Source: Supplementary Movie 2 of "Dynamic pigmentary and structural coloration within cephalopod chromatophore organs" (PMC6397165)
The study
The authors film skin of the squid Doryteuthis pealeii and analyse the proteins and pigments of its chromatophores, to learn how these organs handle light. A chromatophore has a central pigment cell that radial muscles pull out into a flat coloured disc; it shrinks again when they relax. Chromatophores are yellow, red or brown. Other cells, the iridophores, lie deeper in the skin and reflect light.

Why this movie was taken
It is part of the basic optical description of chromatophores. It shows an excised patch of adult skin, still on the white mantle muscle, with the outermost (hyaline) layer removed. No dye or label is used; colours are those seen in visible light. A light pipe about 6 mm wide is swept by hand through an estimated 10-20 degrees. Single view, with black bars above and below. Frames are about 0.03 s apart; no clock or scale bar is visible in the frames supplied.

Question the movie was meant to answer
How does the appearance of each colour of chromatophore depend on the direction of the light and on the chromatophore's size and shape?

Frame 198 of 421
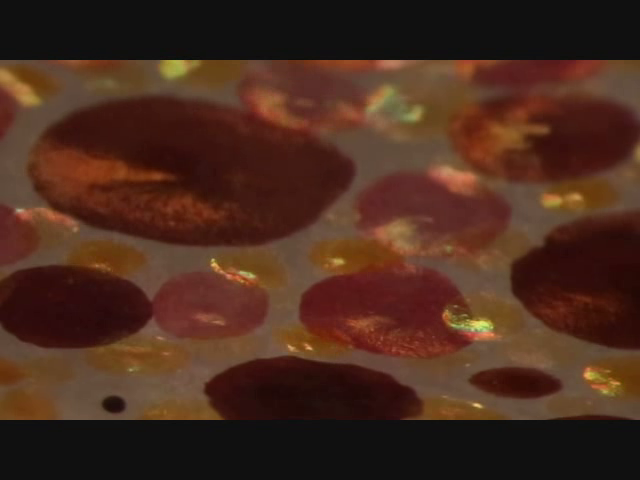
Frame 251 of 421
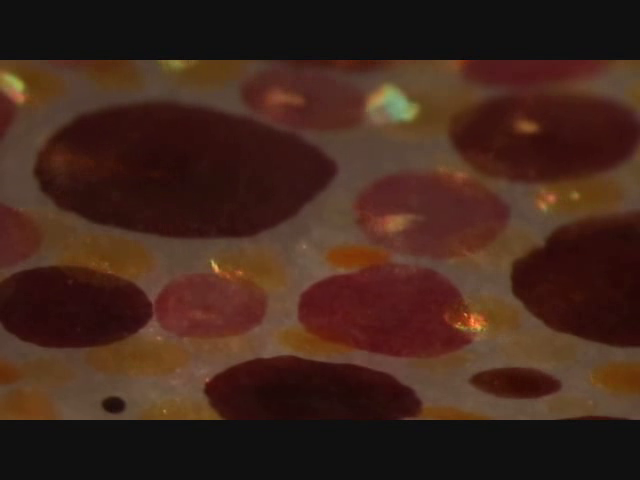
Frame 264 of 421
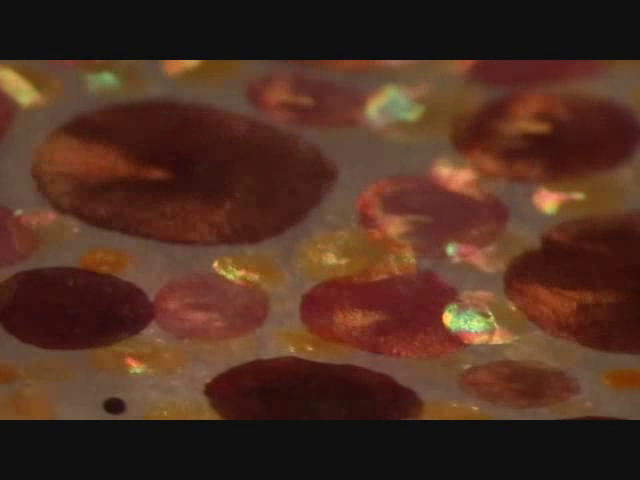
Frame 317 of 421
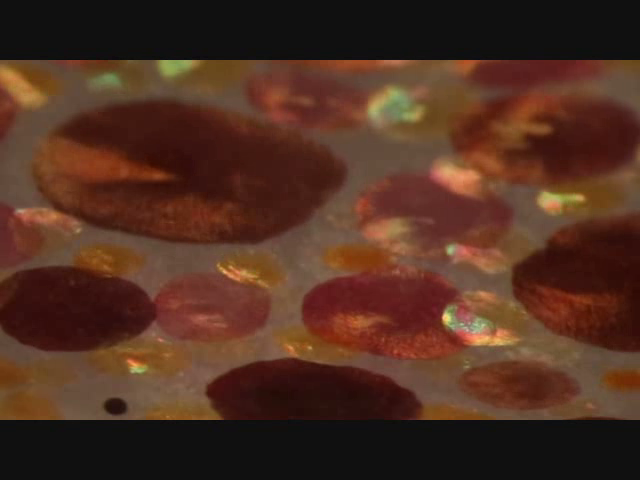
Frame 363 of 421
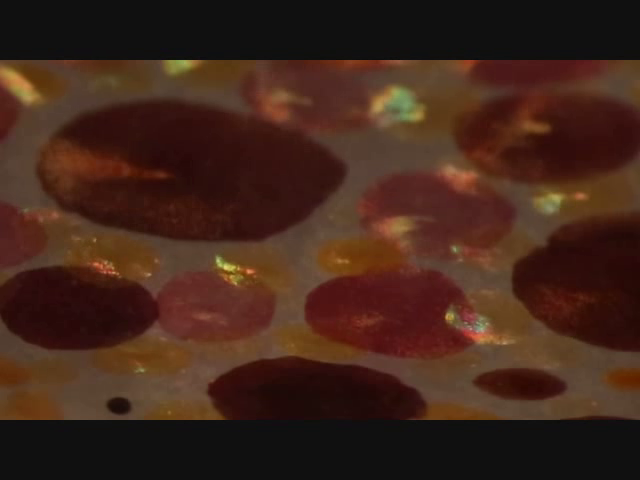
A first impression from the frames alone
Muscle spreading switches on reflection in yellow cells while the light looks nearly constant. Seen: after the light returns, the yellow cell above the left brown disc is a matte orange spot (277-289), fills with pink, gold and green glints when spread (301), and loses most as it shrinks (313-317); the far-right yellow cell also glints when open. The copper wedge on the largest brown disc stays in place meanwhile. Inference: stretching flattens or unfolds a reflector mechanically tied to the sac, so the motor system would control structural colour together with pigment. Exceptions (open but matte at 251 and 412) show that angle is also needed.

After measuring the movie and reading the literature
Squid yellow pigment organs glint when stretched
When muscles spread a yellow pigment organ in squid skin it can gain coloured glints within a fraction of a second and lose them as it shrinks, if the light comes from a suitable angle; the source paper already reports this.

The mechanism cannot be tested here: no movie resolves the reflecting layer, gives a spectrum or stimulates one motor axon. What can be tested is whether glints follow the size of the organ.

They do, in 3 of 3 yellow organs that open or close in frames 264-325. The organ above the left brown disc is a small orange spot at 277, about three and a half times larger at 301 and full of pink, gold and green glints, and almost matte again at 317. The far-right and middle organs do the same at other times. My area mask counts bright pixels and so partly assumes the answer. Pigment height in strips that stay mostly matte still gives correlations of 0.86, 0.48 and 0.64. The far-right strip has no glint pixels, and its height rises from 18 to 56 pixels and falls to 16 as the organ's glint comes and goes. Another size measure failed and was dropped.

The lamp is hand-held. The copper wedge varied by 6% and tissue by 4%, yet organs of nearly fixed size changed glint by 1.5- to 3-fold without going dark. Light therefore adds to the effect but does not explain the switching. With the lamp elsewhere, the left organ is wide yet nearly unlit at 249. At the same strip height it glints more when opening (289) than when closing (317).

Movie 5, stated to have stationary light, is the control. All 4 stimulations produce glints and all 428 rest frames have none. Only 26 of 59 large patches glint at peak, against 0 of 17 of the smallest. Spreading is therefore needed but is far from sufficient. Movie 3 shows the dependence on angle; Movies 1 and 4 cannot test size.

The best explanation is that muscle spreading shapes a thin reflector attached to the organ until part of it meets the viewing angle. The link between spreading and glint is seen; muscle as cause is supported by stimulation; flattening or unfolding is untested. A reflector that is merely too curved when shrunk, or local tilt, remains possible.

The paper already says this. Its text states that iridescence expands and shrinks in register with the organ, Figure 2 shows both conditions, Figure 3 plots colour from this same movie, and the Discussion offers flattening as speculation. Its supplement says the responsible component cannot be named. The other paper I opened does not address reflection. Only the counts here are new, so the score is low.

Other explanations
1. Lamp movement alone. For: hand-held lamp; fixed-size organs vary up to 3-fold. Against: three organs peak at different times (about 268/297, 301-305, 305-307); glint in them falls to or near zero while fixed-size ones stay lit; Movie 5 lamp is stated stationary. About 3%.
2. Tilt or lift of skin, not a change in the organ. For: skin shifts in Movie 5; many wide organs stay matte; opening and closing differ at equal height in the left organ. Against: neighbours in Movie 2 keep glints while test organs switch. Local tilt of the organ's own surface cannot be measured in one view. About 15% as main cause.
3. Reflector always present but too small or curved to aim light at the camera when shrunk, with no unfolding or spacing change. Fits all data; about 20-25% as the full mechanism.
4. Deeper iridophores. For: present in this skin. Against: glint appears as pigment spreads over more skin and stays within its outline; paper gives seconds to minutes for iridophores. About 2%.
5. Segmentation or exposure artefact. For: masks are rough and partly circular. Against: visible by eye, and confirmed in a strip with no glint pixels. About 1%.

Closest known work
PMC6397165 (opened; source): same phenomenon, same movie, same proposed mechanism. Left as new: only per-organ area and glint numbers and the 26 of 59 count. 
PMC8250766 (opened by keyword): chromatophore speed in the same species; the words for reflection or sheath appear only in a reference title, so it does not address this. 
PMC9259870, PMC8285536, PMC6435677 (search results only, not opened): reflectin in cells, films and purified protein, not in the chromatophore organ. Three searches gave nothing closer than the source.

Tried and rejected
Went against or failed: a convex-hull size measure with glint pixels removed gave rho 0.46, 0.61 and -0.06, but took in surrounding tissue (for example 5417 px for the left organ at 277, when it is small), so I judged it invalid and replaced it with the strip height. Whole-organ area correlations are partly circular. Fixed-size organs also change glint, rho with their small area changes 0.56-0.78, circular and light-driven. Most large patches in Movie 5 stay below the glint threshold. Across the whole of Movie 5 rho of yellow area with glint is only 0.47, as most frames are at rest. In good light small organs reached glint fractions up to 0.05 (left) and 0.132 (far right), not always zero.
Hysteresis in Movie 5: glint 510 v 448, 2 v 0, 884 v 223 at roughly equal areas: not consistent. First script ran out of memory. Frames before 35 and after 375 excluded from the small-versus-large comparison because masks fail in the dark; the left organ at 404 was used only as a dark counter-example.

